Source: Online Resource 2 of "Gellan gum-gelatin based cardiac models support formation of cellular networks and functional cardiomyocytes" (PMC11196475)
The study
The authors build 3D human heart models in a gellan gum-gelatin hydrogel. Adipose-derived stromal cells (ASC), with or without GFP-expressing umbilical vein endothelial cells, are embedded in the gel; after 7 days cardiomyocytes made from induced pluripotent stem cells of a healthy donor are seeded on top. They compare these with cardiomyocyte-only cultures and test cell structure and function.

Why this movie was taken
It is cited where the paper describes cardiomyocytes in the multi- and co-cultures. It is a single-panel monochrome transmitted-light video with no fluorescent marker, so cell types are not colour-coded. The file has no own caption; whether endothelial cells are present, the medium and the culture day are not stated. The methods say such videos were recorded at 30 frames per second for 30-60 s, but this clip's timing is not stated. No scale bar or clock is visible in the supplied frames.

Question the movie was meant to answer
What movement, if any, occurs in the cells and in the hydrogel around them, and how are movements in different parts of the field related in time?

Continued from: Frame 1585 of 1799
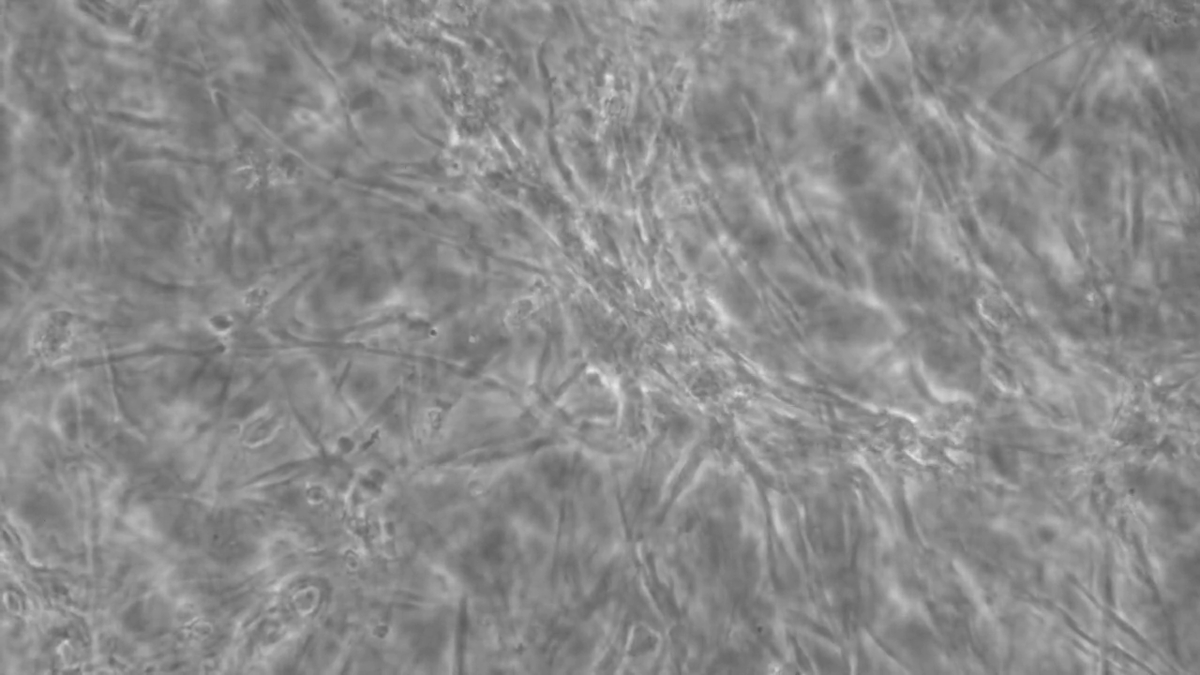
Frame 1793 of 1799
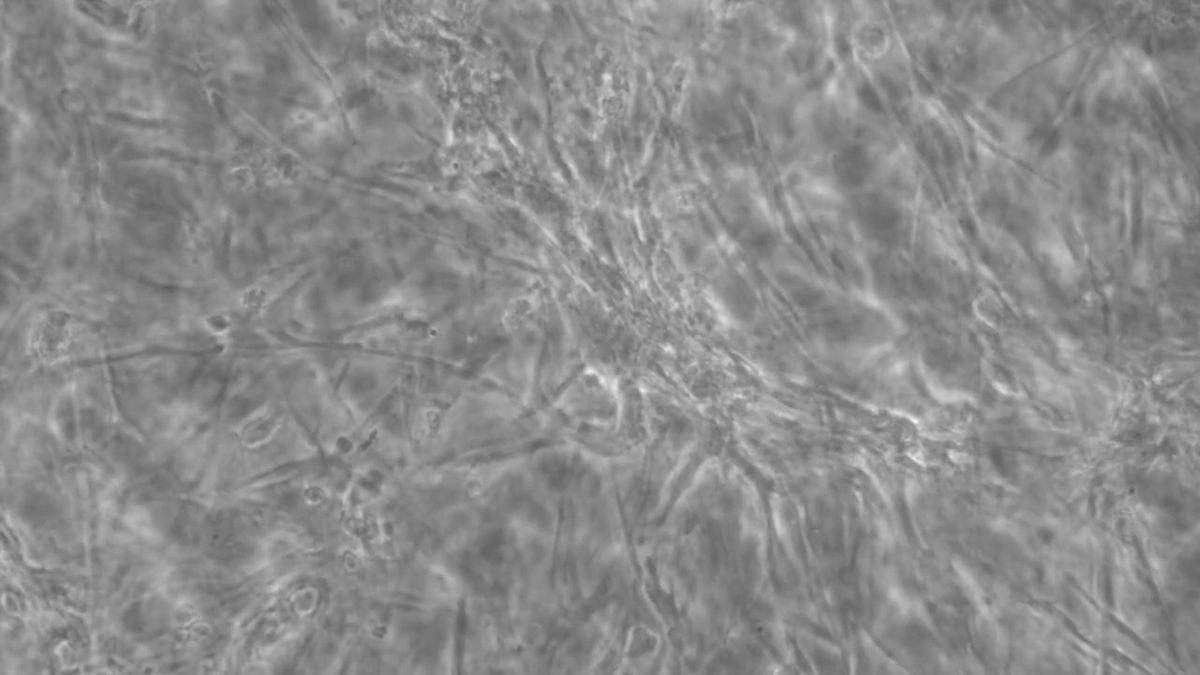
The tissue completes the beat that was starting and two more, and ends the clip at rest, probably in diastole. In the last beat the central strand is extended at frames 1721 and 1730, bunched around its rounded node from about 1740 to 1753, lengthening from about 1756, and settled by 1775–1793. Full contraction is held for only about 12 frames here, slightly less than in early beats, but stroke and both end states closely match them. Calcium cycling and elastic recoil have probably stayed stable throughout.

The three beats since the relaxation near 1540 average about 73 frames, the same as before, although the last interval is a little longer at 76. The clip's length would be one minute at 30 frames per second, so about 24–25 beats per minute is plausible.

Across the clip, the strand beats rhythmically, nearby cells and probably gel move in step, and distant corner cells barely move. That fits a cardiomyocyte-driven core pulling its surroundings. The far cluster compacts in time with the strand and probably contracts itself, but whether electrical or mechanical signals pace it remains open.

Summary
This heart model probably works as a cardiomyocyte-driven core pulling on stromal cells and gel. Excitation would raise calcium and shorten sarcomeres, adhesions would pass the force outward, and stretched cells, matrix and gel would restore resting length. Cell identity and calcium were not shown directly.

The clip opens as the central strand begins to shorten; it is contracted by about frame 7, relaxes by about 30, rests, and shortens again near 72. There are 25 contractions in all. Leaving out one interrupted interval, they come about 73 frames apart (2.4 s, 25 beats per minute, if recorded at 30 frames per second), usually 70–77, with one pause of about 80 before frame 638. Shortening takes about 9 frames (0.3 s), full contraction is held for about 14 (0.5 s), and recoil takes about 11 (0.4 s). Stroke stays within a few per cent and both end states recur through frame 1793, without visible fatigue or slipping attachments. Between frames 448 and 451 the whole field jumps from contracted to resting, so roughly 17 frames are probably missing; this explains the short 54-frame interval there.

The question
The tissue moves rhythmically: the strand shortens, its node rounds up, and attached cells, thin processes and nearby material are drawn in and recoil. Frames 1–7, 19–31, 67–73 and 1221–1293 show this. Movement is largest in the strand's arms, several times smaller in the sparse processes, and least at the distant corner cells. All regions keep the same rhythm. Averaged over beats, the far cluster starts within about a frame of the lower strand, while the upper arm and sparse processes reach the same stage about one to two frames later (roughly 20–70 ms). That lag could be slow mechanical transmission or conduction.

The movie answers clearly that movement occurs and that regions share one beat. It answers only partly for the hydrogel, whose motion is inferred from embedded cells, and it does not separate electrical conduction from mechanical pulling.

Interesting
First, the strand holds its contraction before recoiling (about frames 367–382), slightly more briefly late in the clip. This could reflect a long action potential, slow calcium clearance or viscous drag from the gel. I am confident of the hold, not its cause; simultaneous voltage, calcium and displacement imaging, with gel stiffness varied, would test it.

Second, the sparse processes creep back for much of diastole, with about a fifth of their movement still to recover when the strand has settled. This might be viscoelastic recoil of gel and stroma or residual cardiomyocyte tension. The creep recurs beat after beat, so I am fairly confident of it, not of its cause; comparing recoil with and without myosin inhibition would help.

Third, the far cluster compacts in time with the strand, and its cells move farther than those between the two. That favours a second contracting group over passive tissue pulled by the strand, with moderate confidence because links may run out of focus. What synchronizes it is unknown: fibroblasts can relay excitation between cardiomyocyte groups, though more slowly as more of them intervene (PMC3123623), and human cardiac spheroids without direct contact can synchronize through a shared mechanical load (PMC8313529). Calcium imaging during contraction block would reveal its own activity; cutting the bridge or blocking gap junctions would test coupling.

